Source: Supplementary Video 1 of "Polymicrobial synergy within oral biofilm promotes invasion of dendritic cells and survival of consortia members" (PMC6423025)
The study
The authors grow three oral bacteria, Streptococcus gordonii (cocci), Fusobacterium nucleatum (long fusiform rods) and Porphyromonas gingivalis (short rods), alone or together as a consortium, and test how this affects the bacteria and their interaction with human dendritic cells made from blood monocytes (MoDCs). They also study samples from people with and without periodontitis.

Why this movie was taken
It shows MoDCs with the immature consortium, meaning the three species were combined with no time to mature together; a companion movie uses a consortium grown for 12 h. Bacteria were placed in the lower chamber of a membrane double-chamber slide and MoDCs were added to the upper chamber immediately afterwards. Greyscale time-lapse in a single panel, with no fluorescent marker described; x40 magnification, 37 °C, 5% CO2, normoxic. Imaging lasted 24 h; the frame interval and a scale bar are not given. Some frames carry text labels added by the authors.

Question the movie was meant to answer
How do MoDCs behave over 24 h with an immature consortium, in their shape, their movement, and their contacts with bacteria and with each other?

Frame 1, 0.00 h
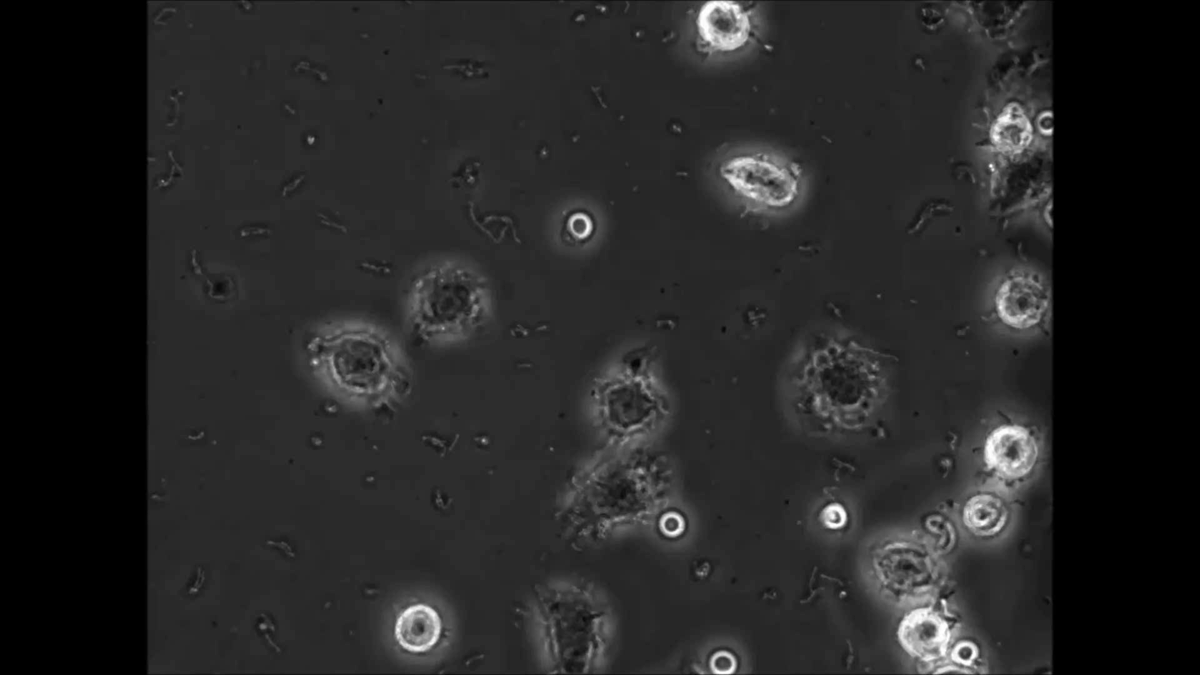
Monocyte-derived dendritic cells, the sentinels of this system, meet three oral bacteria that have had no time to build a shared community. Immature MoDCs are known to sample their surroundings by phagocytosis and macropinocytosis. When Toll-like receptors and lectins detect bacterial products, they normally mature, extend dendrites, change their motility and often cluster. *F. nucleatum* is known to bridge other oral species through its adhesins, while *P. gingivalis* can enter dendritic cells and blunt their maturation. The movie probes which of these responses a freshly mixed consortium provokes.

At the start, the MoDCs are mixed in state. Some remain round and strongly refractile, so they are probably weakly attached; others have flattened, with a dense centre and a ruffled, vesicle-rich margin, suggesting adhesion and active membrane. Most stand alone or in pairs, with a looser gathering along one side of the field. The small, smooth refractile spheres may be dying cells or contaminating lymphocytes.

The bacteria lie scattered as single rods, short chains and small clumps, without a continuous biofilm; shape alone cannot securely identify the species. Several MoDCs already have bacteria-like rods at their edges, including a thin filament projecting from one spread cell. Contact therefore seems to have begun, but phase contrast cannot separate bound from engulfed bacteria.

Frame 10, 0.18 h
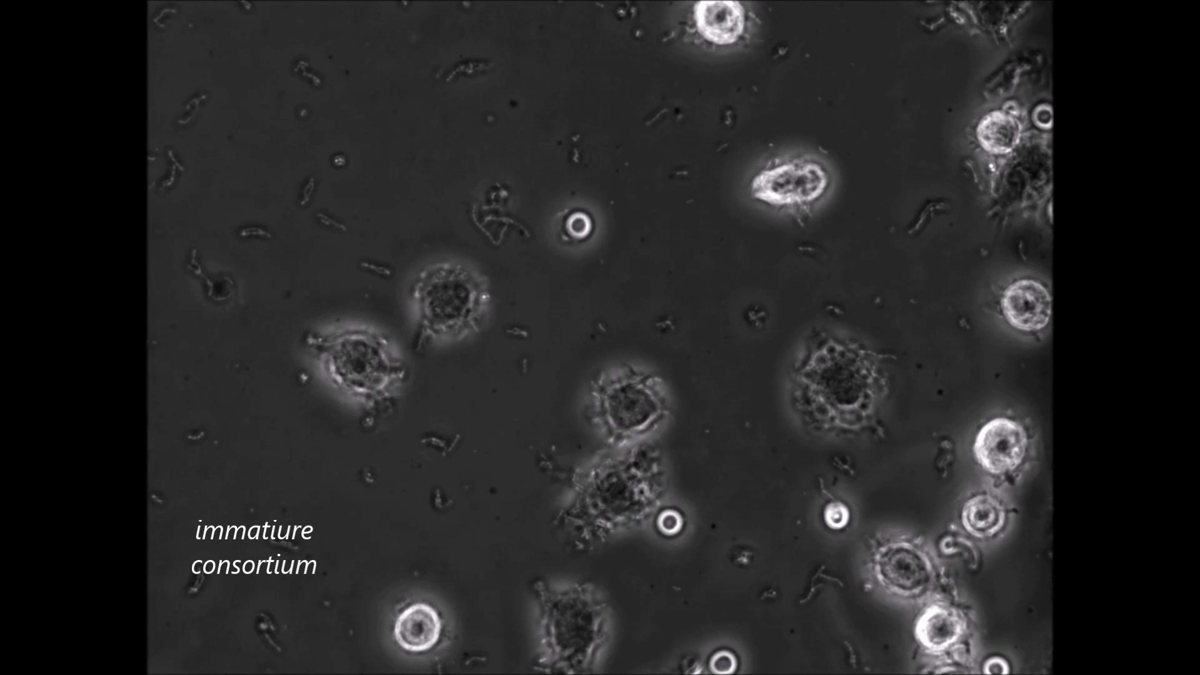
The MoDCs are active within about 11 minutes, and they differ in how they behave. The elongated, refractile cell crawls steadily by just under half its length, turning as it goes. Its blunt end leads and its tapered end trails, a polarity consistent with amoeboid, actomyosin-driven migration, and fine rods or processes stay on its flank. The large flattened cell stays put, but its margin reshapes and its rim vesicles become larger and clearer. These are probably macropinosomes or phagosomes, although a focus change could sharpen them. Its thin filament still projects, so no uptake of that structure is visible.

The upper cell of the central pair loses the dark projection at its far edge, by retraction, uptake or release of attached material. Rods remain at several MoDC edges, but no engulfment can be followed.

Among the bacteria, a small clump closes on a neighbouring chain until they nearly touch. Drift could explain this, and adhesion is unproven. The MoDCs have not yet gathered into a cluster.

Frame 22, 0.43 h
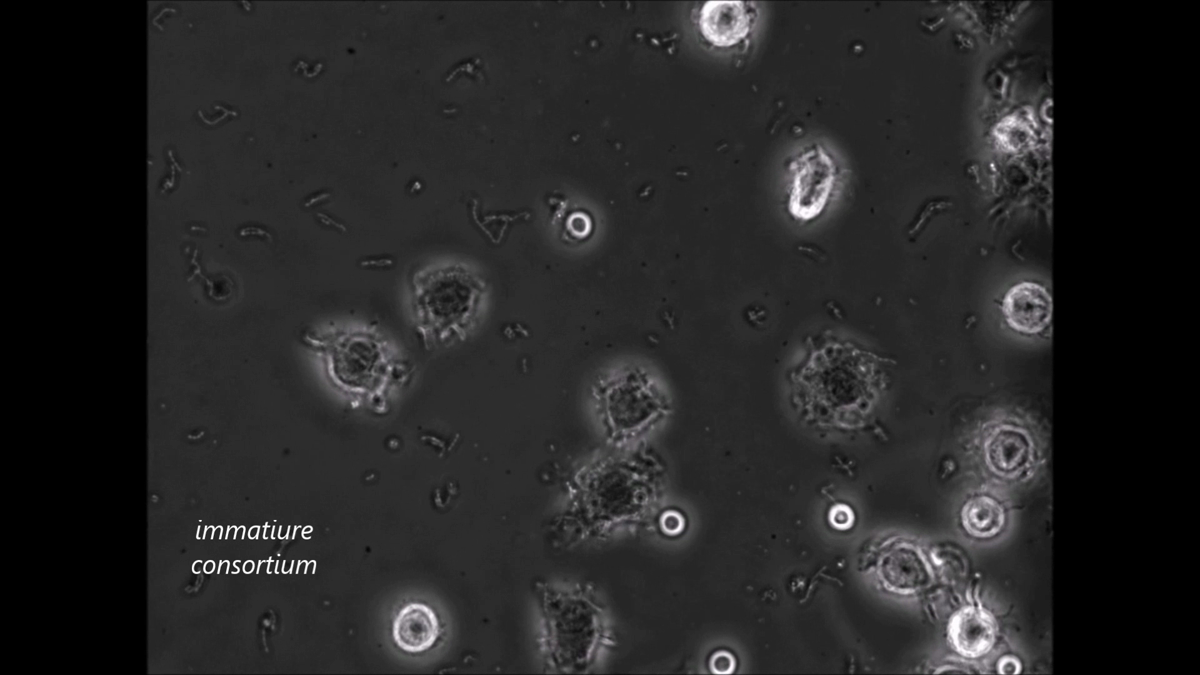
More MoDCs are now attaching and spreading. The round, refractile cell by the side gathering flattens: its bright halo fades over about a quarter of an hour and then collapses in the last few minutes, as a thin, ruffled skirt opens around a dense centre. This probably reflects integrin adhesion and Arp2/3-driven actin growth, and settling on the substrate could cause it as readily as bacterial sensing. A second bright cell in that gathering becomes irregular against its spiky neighbour.

The elongated MoDC turns as it crawls, swinging its long axis through roughly 70° while still advancing about a third of its length. Its formerly tapered end rounds up and its opposite end turns angular, so its front is being remodelled and its polarity is not fixed. Another bright cell shifts and shows several fine filaments on one side, either attached rods or its own processes.

The bacterial clump leaves the chain and reaches a small refractile sphere, so their earlier approach was not stable coaggregation. The filament on the large flattened cell remains outside.

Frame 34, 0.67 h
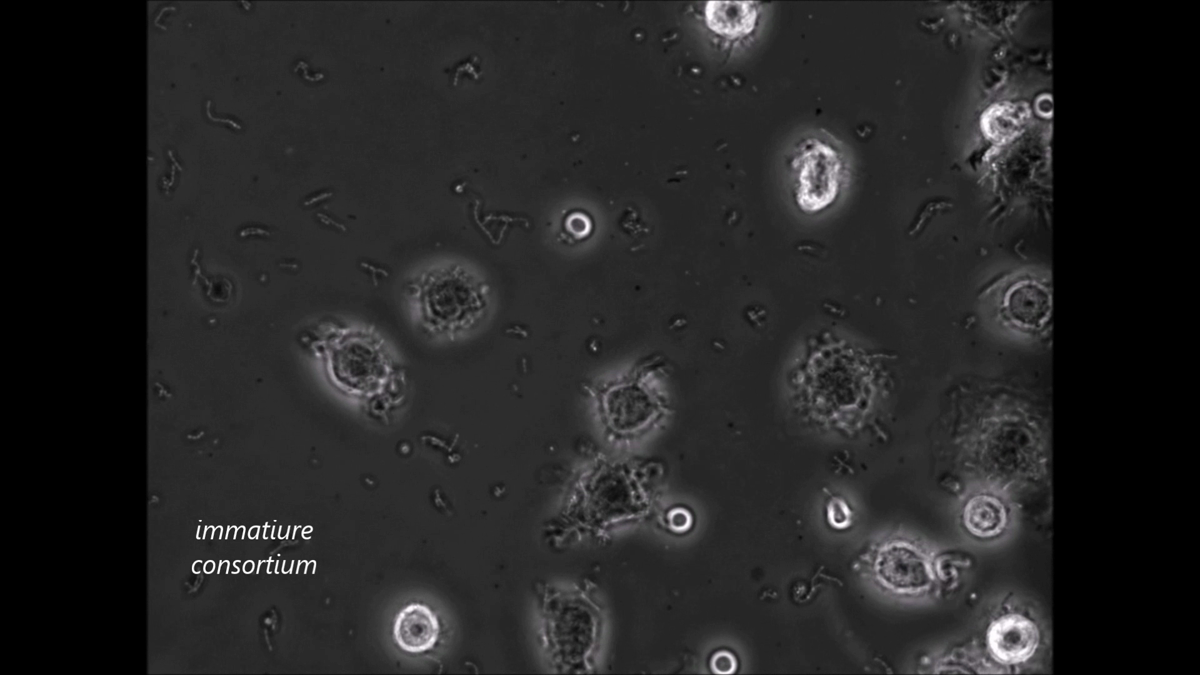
Spreading is moving through the side gathering cell by cell. The MoDC that had begun to flatten loses its remaining halo within about two minutes, then widens more slowly into a thin, granular veil. Its round neighbour follows over some fifteen minutes, dimming around a dark centre as a margin opens. This staggered timing probably reflects when each cell engages its adhesions, though bacterial cues may contribute.

Other MoDCs remodel without travelling far. The elongated cell pauses, moving only about a tenth of its length and keeping its overall proportions, while a bacteria-like filament arrives at its upper end and then lies along its edge; this suggests capture, but not internalisation. A curled fold at the end of a spread cell in the lower gathering keeps changing shape, probably a membrane ruffle or an early cup. The bright cell beside it shifts by nearly its own width and loses most of its visible filaments.

The bacterial clump leaves the refractile sphere, so that contact was also transient. Another small sphere becomes teardrop-shaped, so it is deformable.

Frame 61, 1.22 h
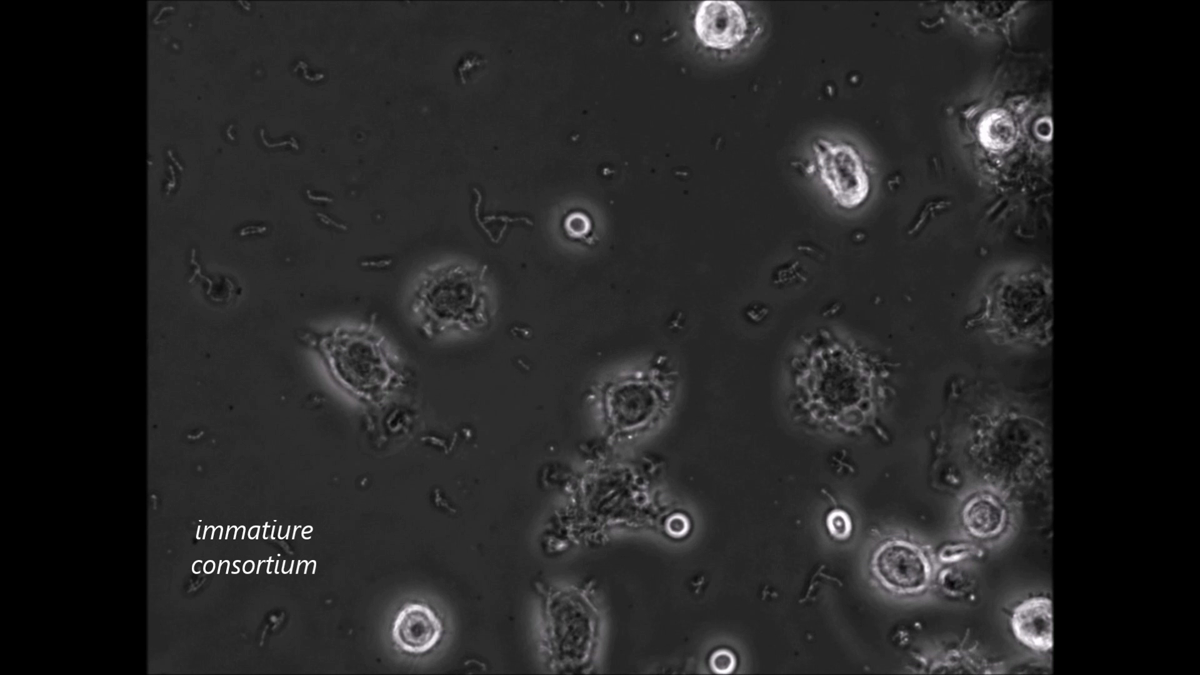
The MoDCs keep remodelling locally and do not cluster. In the side gathering, the cell that still had a bright ring around its dense centre flattens into a granular veil by about 0.78 h and stays flat, so spreading takes minutes. Others go the opposite way: the lower-gathering cell beside the curled fold becomes rounder and smoother, so spreading is not a one-way programme.

The elongated MoDC tilts and resumes crawling, advancing by about a third of its length, blunt end first, while its spiky rear keeps small attached material. This restored polarity suggests renewed actomyosin contraction. The filament I read as captured no longer lies along its edge, so that contact was probably transient. A granular lump also gathers at one end of a spread MoDC and stands off from its dense body, either bacteria or a protrusion of its own membrane.

A bacterial clump drifts steadily past stationary chains. All three species lack flagella, so passive flow probably carries it while the chains are attached. The curled fold persists without visible uptake.

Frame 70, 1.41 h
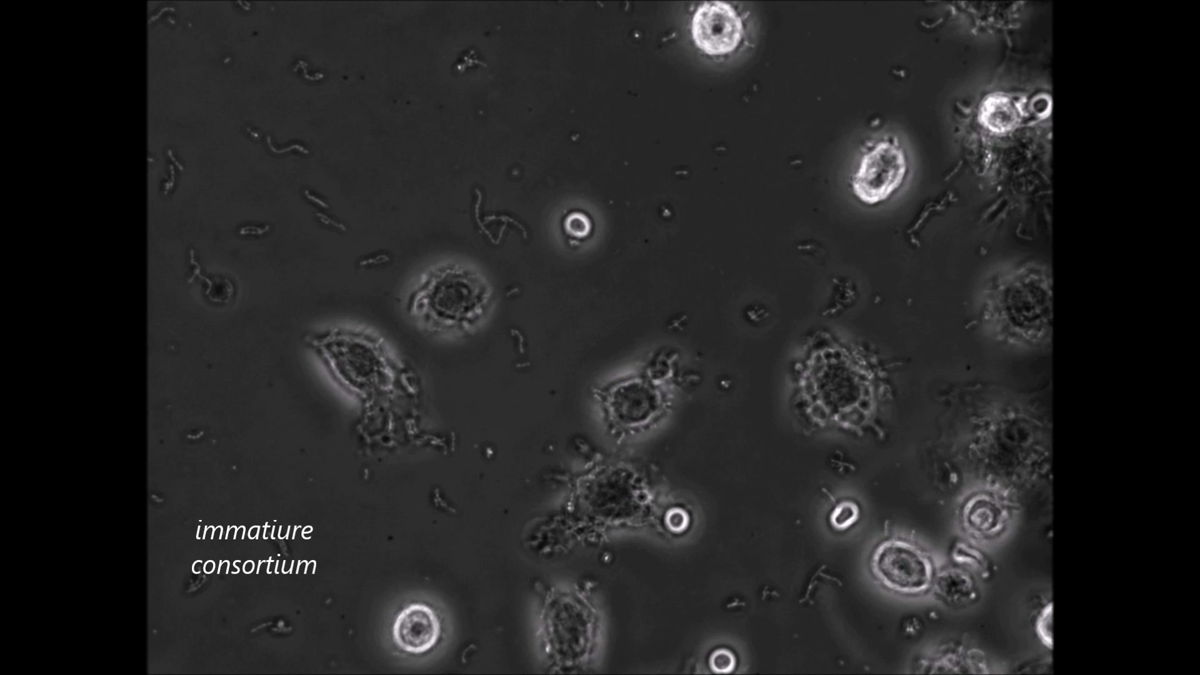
The MoDCs are repositioning without clustering, while the bacteria show their first more convincing joining. The spread cell with the granular lump at one end extends a thin, granular apron past it within about four minutes, reaching a short bacterial chain. This apron then persists while its main body becomes smoother and tapered. The lump may therefore belong to this protrusion, probably actin-driven, although adherent bacteria could contribute to its texture. Uptake cannot be seen.

The elongated MoDC swings its long axis over and shifts sideways by about half its length within some ten minutes, losing most of its flank material; its proportions hardly change, so it is re-aiming rather than rounding up. A nearby rod stays put as the cell leaves, so proximity does not mean capture.

A drifting bacterial clump meets a rod near the vesicle-rich MoDC, and a small pair reaches the end of a branched chain. Both remain together over several minutes, unlike earlier collisions. Adhesin-mediated coaggregation is plausible, but species and bond strength are unknown.

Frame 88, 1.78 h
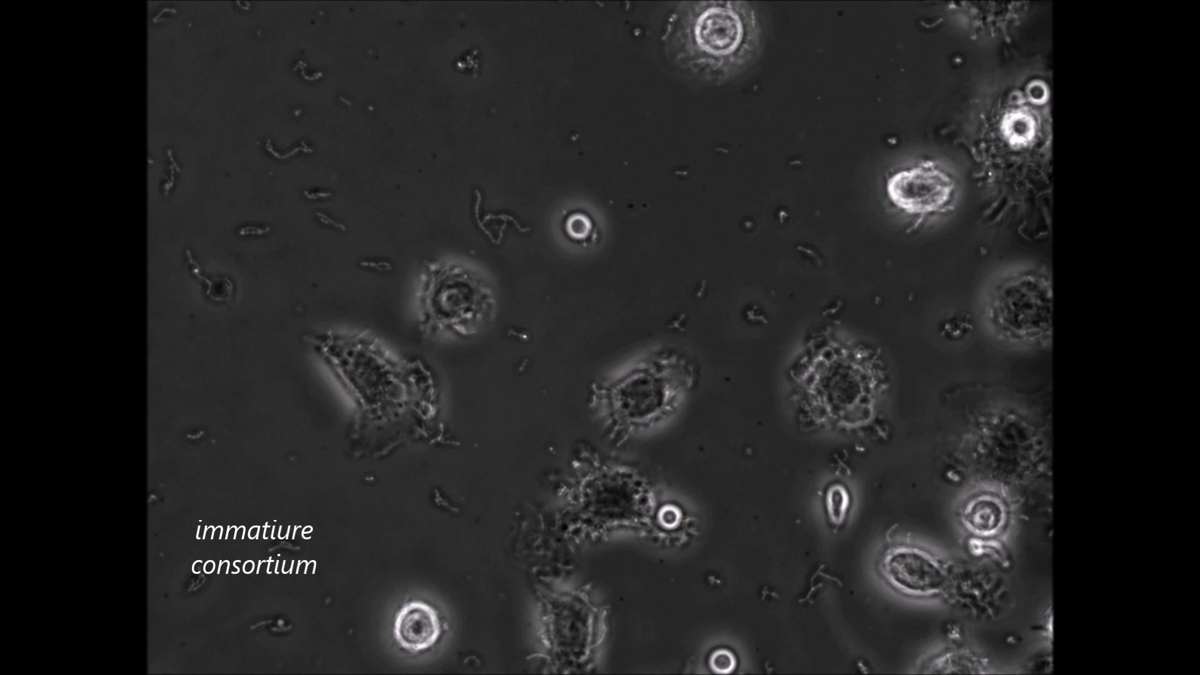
The MoDCs are now making broader contact with bacteria and with each other. The elongated MoDC swings its long axis and crawls about half its length toward a stationary bacterial chain, reaching it by about 1.59 h. It then stalls over the chain, leaving only a few filaments projecting from its flank. This could be adhesion or the start of phagocytosis, but overlap alone would look the same.

Elsewhere, spreading continues. The isolated round MoDC at the field's edge opens a thin skirt, mostly in the last few minutes. The cell with the apron flattens and widens around its former lump, supporting a protrusion. The upper central cell similarly brings its lump into its margin, while its lower neighbour extends a granular sheet to the MoDC beyond, probably through actin-driven growth. This is local contact, not yet a cluster.

The bacterial clump near the vesicle-rich MoDC drifts away and leaves its rod behind, so the joining I favoured there was transient.

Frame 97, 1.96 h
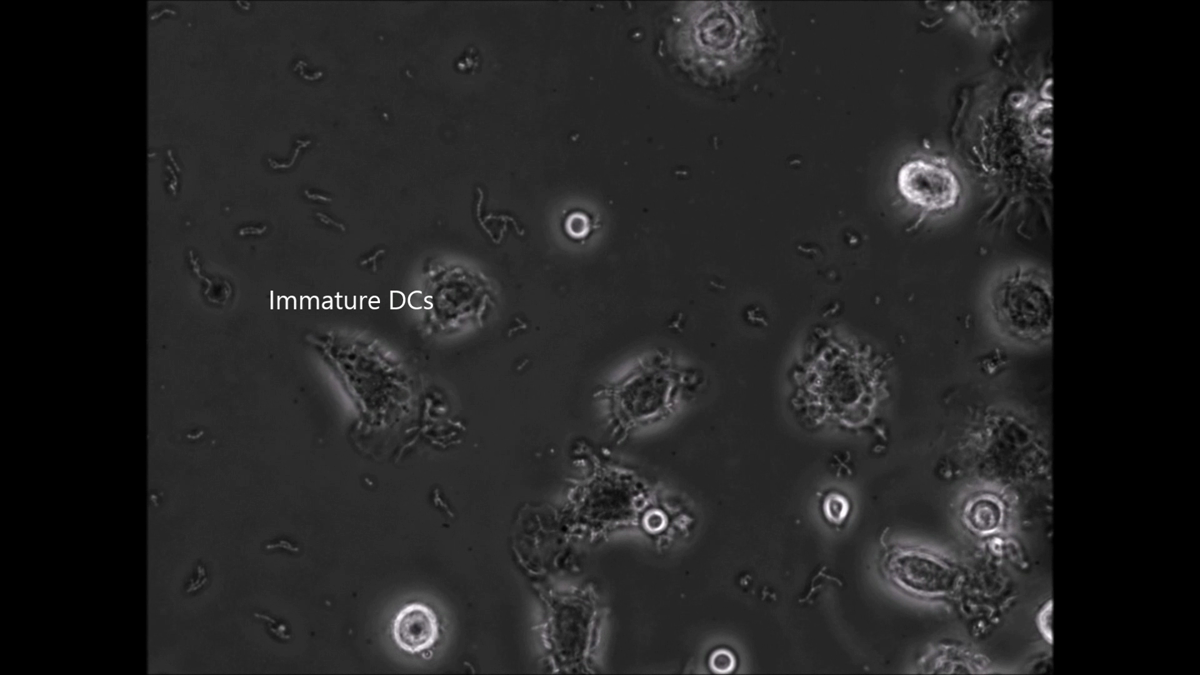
Spreading reaches more of the MoDCs while their hold on bacteria stays selective. The isolated MoDC that had opened a skirt now loses its bright central ring and flattens. In the side gathering, the ring-shaped cell dims within minutes and shifts outward, while a thin, dark-edged veil opens beside it, probably lamellipodial growth, though a neighbour could have made it. The authors label the cells immature DCs; nothing here reports maturation markers.

Membrane remodelling continues elsewhere. The vesicle-rich MoDC sprouts small lobes from its margin, probably ruffles, but keeps its largest clear compartments, so not every vesicle is short-lived. Below the central MoDC, the granular sheet resolves into a folded, thin lamella. The large angular MoDC loses the fold on its flank as a rod-rich lump separates from its dense body; a thin sheet may still join them.

A bacterial clump drifts against a rounded MoDC in the side gathering and then past it, so contact does not guarantee capture. No uptake or multicellular cluster is evident.

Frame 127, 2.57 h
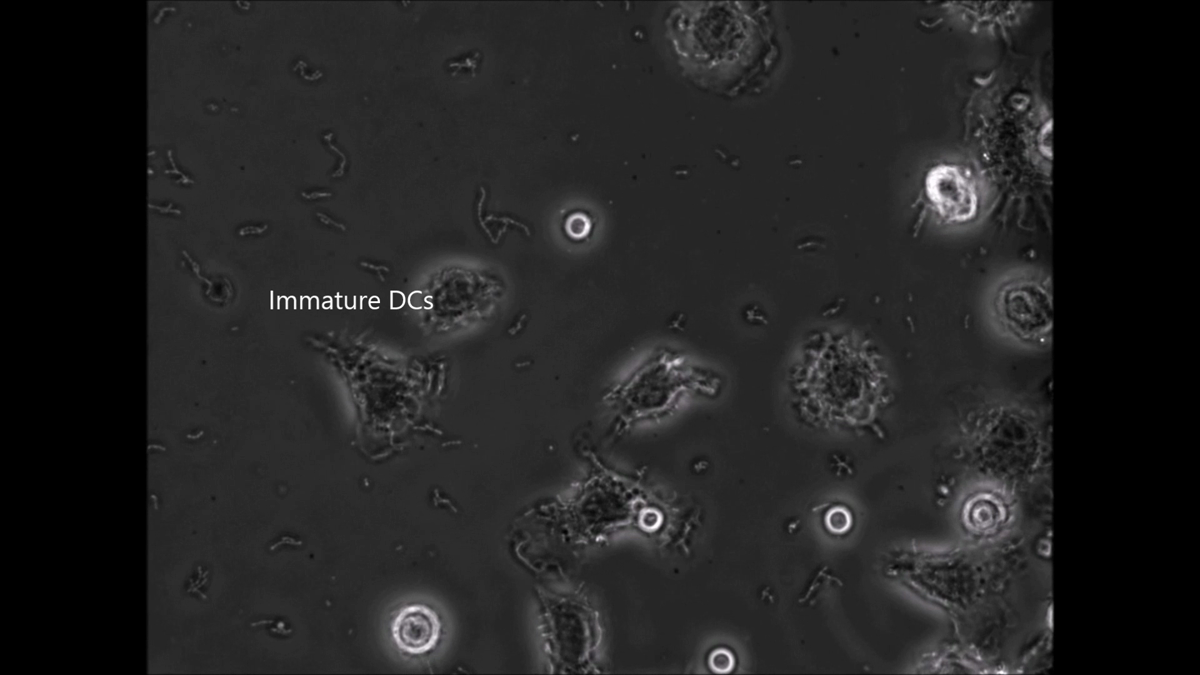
The MoDCs are drawing peripheral material in and broadening their contact with neighbours. The large angular MoDC closes the gap to its rod-rich lump between 2.06 and 2.16 h, then becomes a broad triangle with rod-like projections at its edge. This supports a thin connecting sheet over detachment, probably pulled in by actomyosin or filled by cell advance; it may bring bacteria closer, but engulfment isn't resolved. The oval MoDC in the lower gathering similarly flattens and merges in outline with its granular lump by about 2.27 h.

The refractile MoDC is first approached by its neighbour's changing granular sheet, then itself shifts about a third of its width toward that cell in the last few minutes. Its filaments stay nearly in place behind it, suggesting anchored rods or retraction fibres.

The central elongated MoDC pushes out a blunt protrusion by 2.47 h, and the uppermost MoDC opens a lamella with a folded margin. The teardrop sphere rounds up, so its deformation was reversible. These contacts still don't amount to a cluster.

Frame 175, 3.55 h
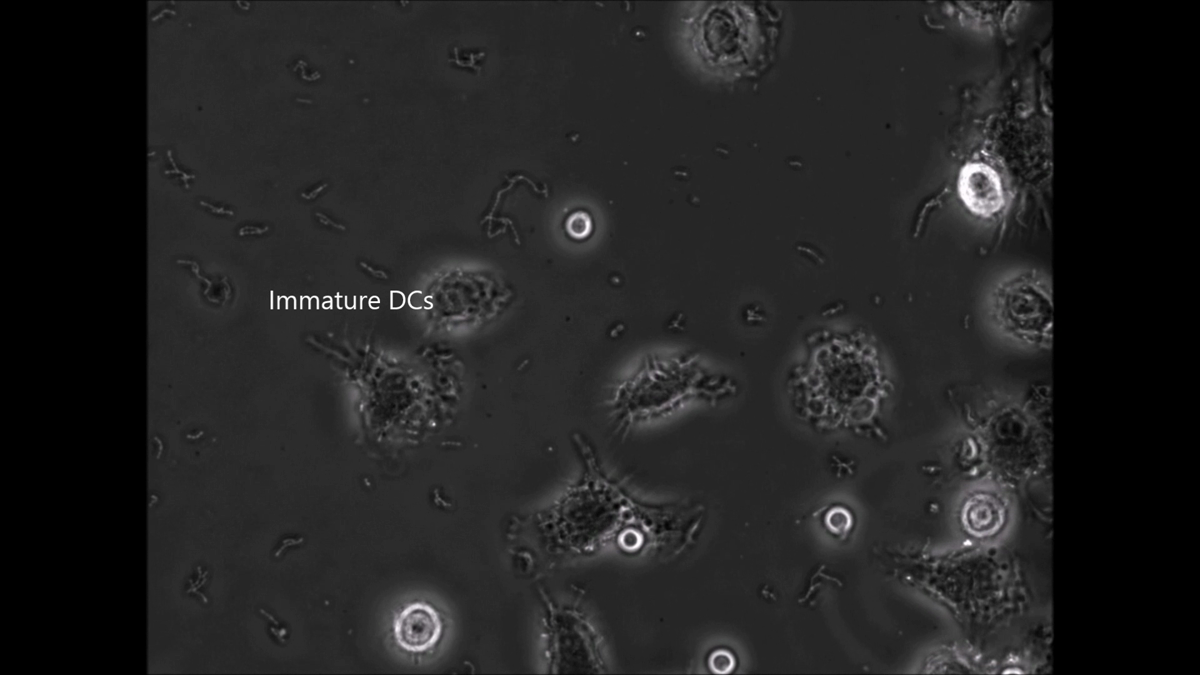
The bacteria now join visibly, while the MoDCs remodel their membranes. A drifting chain meets the tip of the branched chain at about 2.9 h and binds end to end; the joined chain bends into an arch by about 3.3 h and stays together. That is lasting coaggregation, not growth, and adhesins could explain it, although the species are unknown.

The vesicle-rich MoDC shows several clear compartments again by about 3.06 h and keeps them, alongside its largest one, which never left. They are probably macropinosomes, though phagosomes or stress vacuoles remain possible; no bacterium can be followed into one.

The refractile MoDC advances another half-width into contact with its spiky neighbour. A jointed filament stays behind, joined by a fine thread, which favours an anchored bacterial chain over a retraction fibre.

Elsewhere contacts loosen. The cell bearing the small sphere lengthens a stalk at its upper edge but withdraws most of the folded lamella that reached its lower neighbour. The large angular MoDC retracts its lower tip and gains a lobed flank, while the uppermost cell partly rounds up. No cluster has formed.

